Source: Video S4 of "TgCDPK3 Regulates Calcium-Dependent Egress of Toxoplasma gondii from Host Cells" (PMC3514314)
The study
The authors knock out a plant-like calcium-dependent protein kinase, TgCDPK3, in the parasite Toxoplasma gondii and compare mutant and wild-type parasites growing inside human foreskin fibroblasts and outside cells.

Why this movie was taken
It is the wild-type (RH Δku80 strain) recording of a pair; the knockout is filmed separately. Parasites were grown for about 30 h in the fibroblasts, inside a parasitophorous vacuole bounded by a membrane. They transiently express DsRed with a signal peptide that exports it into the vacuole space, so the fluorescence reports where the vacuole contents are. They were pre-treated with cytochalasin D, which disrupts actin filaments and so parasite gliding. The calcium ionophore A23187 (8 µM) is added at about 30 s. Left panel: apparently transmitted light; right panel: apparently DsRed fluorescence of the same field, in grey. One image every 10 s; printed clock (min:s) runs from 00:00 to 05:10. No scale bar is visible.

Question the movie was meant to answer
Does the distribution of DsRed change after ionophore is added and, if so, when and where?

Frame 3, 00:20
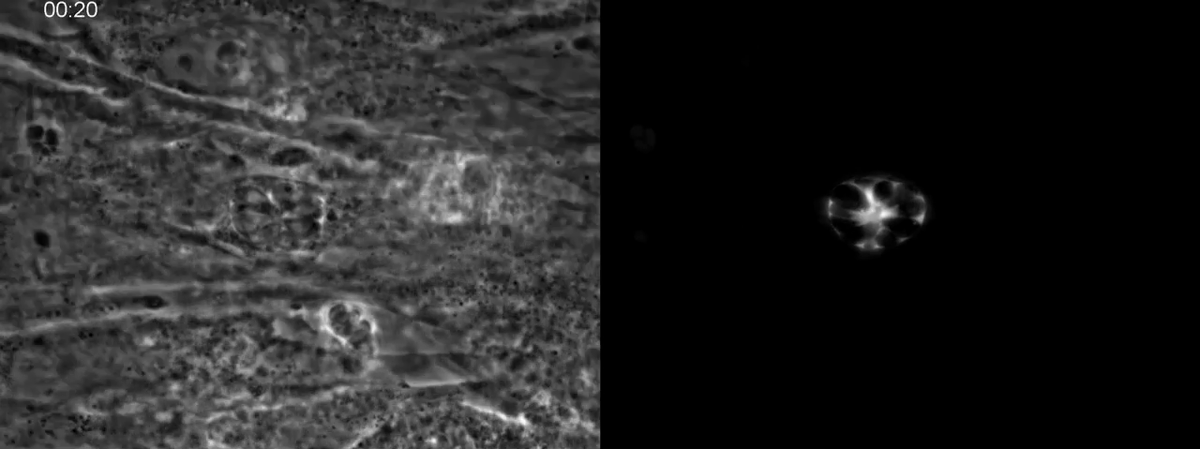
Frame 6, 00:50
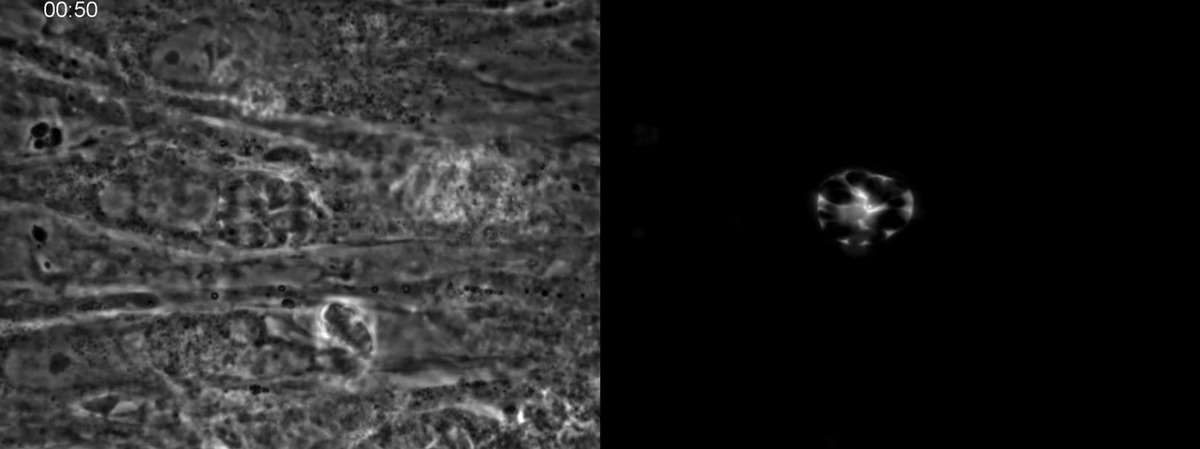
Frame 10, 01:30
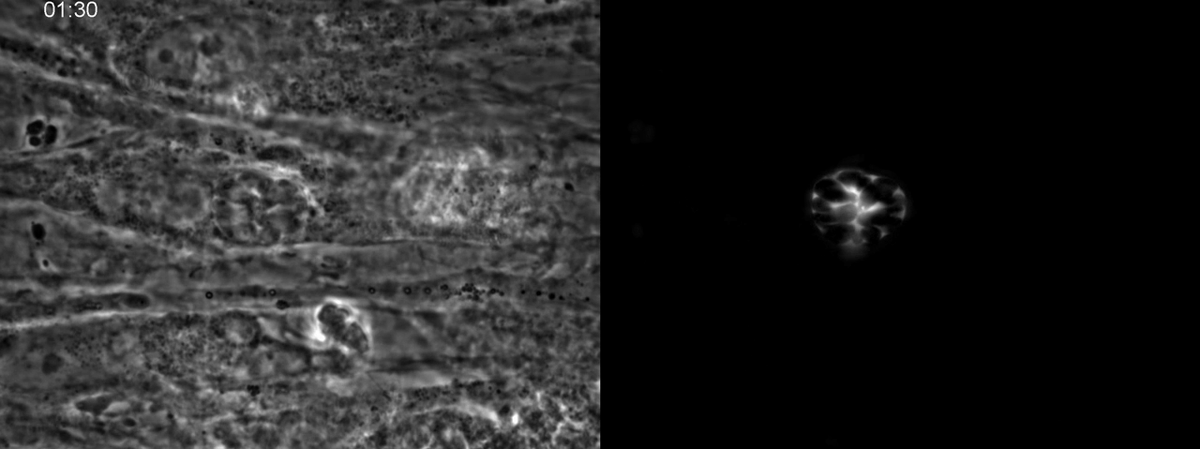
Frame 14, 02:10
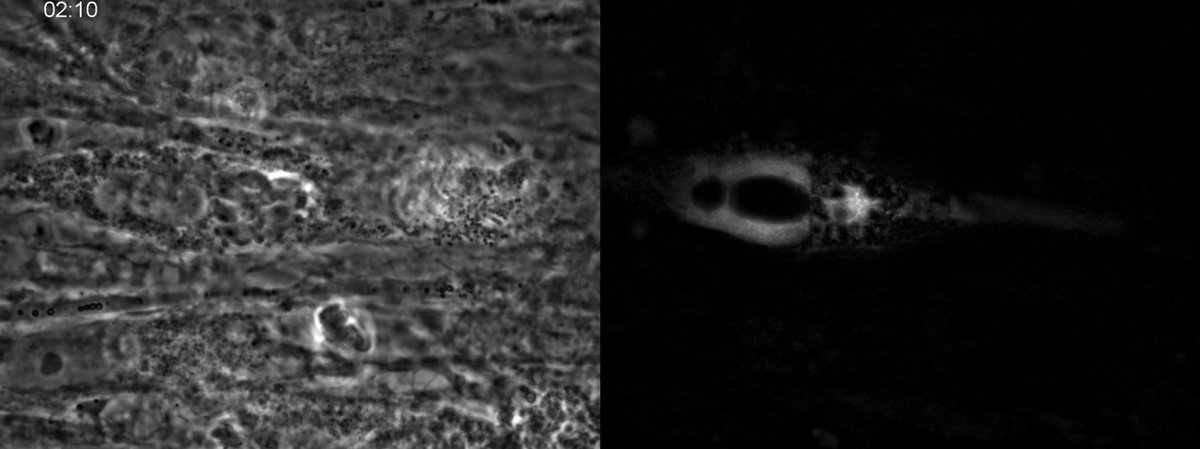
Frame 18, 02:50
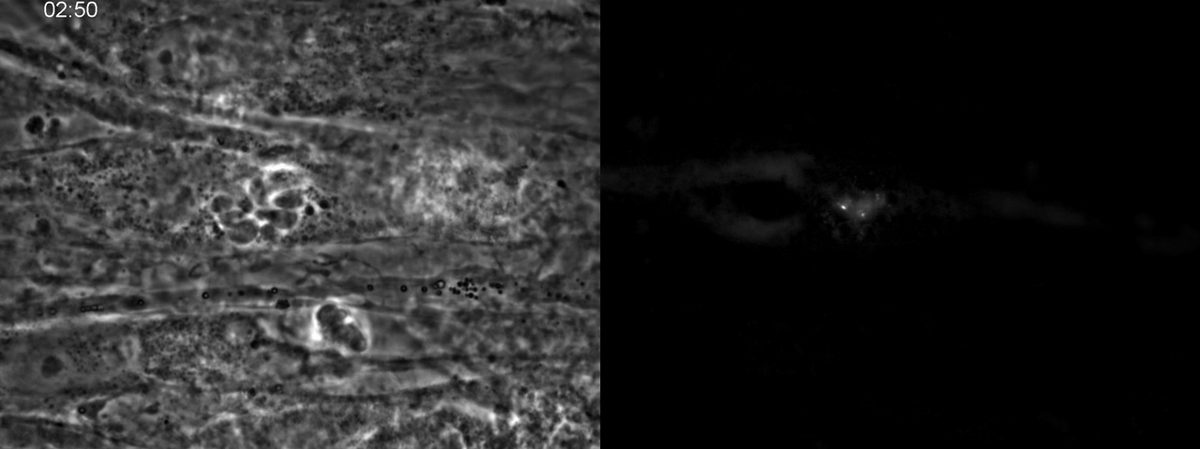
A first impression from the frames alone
Vacuole retention fails abruptly after a silent lag, while the parasites stay in their rosette. Seen: DsRed is confined through 01:30. It is first clearly outside the vacuole at 01:40, encircles the nucleus by 01:50 and fills the perinuclear cytoplasm by 02:10, with no parasite leaving. Inference: about a minute of apparent tightness followed by failure within roughly one 10 s interval suggests a threshold step, such as cooperative pore assembly or a burst of microneme secretion, rather than steadily increasing leakiness. Known: secreted TgPLP1 can permeabilise this membrane, but neither TgPLP1 nor calcium is imaged here. Caveat: the display appears to rescale to the brightest point, so a weak earlier leak could be hidden.

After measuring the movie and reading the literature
Parasite vacuole stays sealed, then suddenly leaks
In the one wild-type vacuole filmed, the compartment holding the Toxoplasma parasites showed no measurable leak for about a minute after a calcium trigger, began leaking within one 10-second interval, and then emptied over roughly 30-40 seconds.

What could not be tested comes first. Only one wild-type DsRed vacuole exists (1 of 1), at 10 s per frame and with rescaled display, and there is no PLP1-null, vehicle-only or calcium-sensor movie. The timing is therefore a description of one event, and its mechanism is inferred.

Within that limit the observation is sound. After ionophore, DsRed stays inside for about a minute, then appears in the host cytoplasm between two consecutive frames. The nearby host region reads 0.01 counts at 01:30 and 9.5 at 01:40, and a fixed low display range shows the same.

The first reader's worry about display scaling is justified: each frame is stretched to its brightest point. I used the share of signal outside the vacuole within each frame, which does not depend on gain. It stays at a 3-4% halo baseline through 01:30, then runs 15, 29, 52, 69 and 73%. Dimming the 01:40 pattern and re-clipping it shows that a leak one fifth as large would have been visible at 01:30, but one tenth could hide. Steady leakage from ionophore addition is excluded; a small leak that accelerates is not.

One correction: onset is abrupt, emptying is not. Half the signal is outside by about 02:00 and the plateau comes at 02:10-02:20, so the barrier drains rather than vanishes.

Several measurements count against a clean story. A focus or stage jump coincides with onset. The one comparable earlier jump, at frame 3, caused no leak, but later ones are uninformative. The released share declines to 60% by the end, unexplained. The vacuole changed shape before release. The first-leak asymmetry may be focus or cell shape.

The knockout DsRed vacuole shows no comparable release for ten minutes (1 of 1). Wild-type egress in two companion movies falls at a similar time. Files S1 and S2 appear exchanged relative to Fig 3F.

The best explanation is the authors' own: calcium-driven microneme secretion delivers TgPLP1, which permeabilises the membrane. A cooperative pore threshold, a secretion burst and an upstream calcium switch would look alike here, so the threshold reading is only partly supported.

The paper reports the release and prints matching stills, without a curve. PMC6294395 plots the same readout at the same frame interval with PLP1-null controls; I could not see its traces. PMC9113570 describes a calcium threshold and feed-forward permeabilisation. This is the movie's intended result with a small kinetic refinement.

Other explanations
1. Gradual leak hidden by scaling: a linear leak from ionophore addition is excluded, but about one tenth of the frame-11 signal could hide and then accelerate. Steady leak about 7%.
2. Mechanical or handling rupture: the focus/stage jump coincides with onset. Focus alone cannot make host fluorescence that persists and spreads around a dark nucleus. The only comparable jump before release, frame 3 (7.1), caused no leak; the larger ones (frames 18, 20, 21) come after release and test nothing. About 8%.
3. Parasite-driven tearing: cytochalasin D and the persisting rosette outline argue against; no tracking. About 3%.
4. Ionophore acting directly on membrane or host: the knockout vacuole holds under the same ionophore (1 of 1). About 2%. No live vehicle-only control.

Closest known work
Nearest opened: PMC6294395 (text; its figures not seen): DsRed escape from the vacuole under cytochalasin D, every 10 s for 5 min, plotted as traces; wild type permeabilises shortly after zaprinast, PLP1-null and loop mutants do not. Same assay; differs in inducer and aim. What is left as new is only the lag/onset/emptying description of this one vacuole, and those traces may already show it.
PMC2662845 (Kafsack 2009; not openable; known through citations): original assay and PLP1 requirement.
PMC4223073 (opened): ionophore plus cytochalasin D makes infected cells PI-permeable, PLP1-dependent; end point.
PMC9113570 (opened): calcium threshold for microneme secretion, feed-forward PLP1 permeabilisation; host calcium rises before vacuole rupture.
PMC3510250 (opened): CDPK3 egress mutants, delayed host permeabilisation; no DsRed match.
PMC9624417 (abstract only): positive feedback in calcium-induced egress.

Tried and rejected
Absolute intensity over time: frames are rescaled to their brightest point. A dim neighbouring fluorescent cluster as gain reference: near the clip and blurred by focus. Fixed host mask in frames 1-5: contaminated by vacuole drift (apparent host mean 1.6 falling to 0.16), so only frames 8-12 were used. Small spots near the nucleus as a pre-leak: present before ionophore. Vacuole rounding before release: confounded by focus and drift. Late focus jumps as a control for rupture: dropped, they follow release. S1 file as wild-type egress control: it shows the non-egressing field.

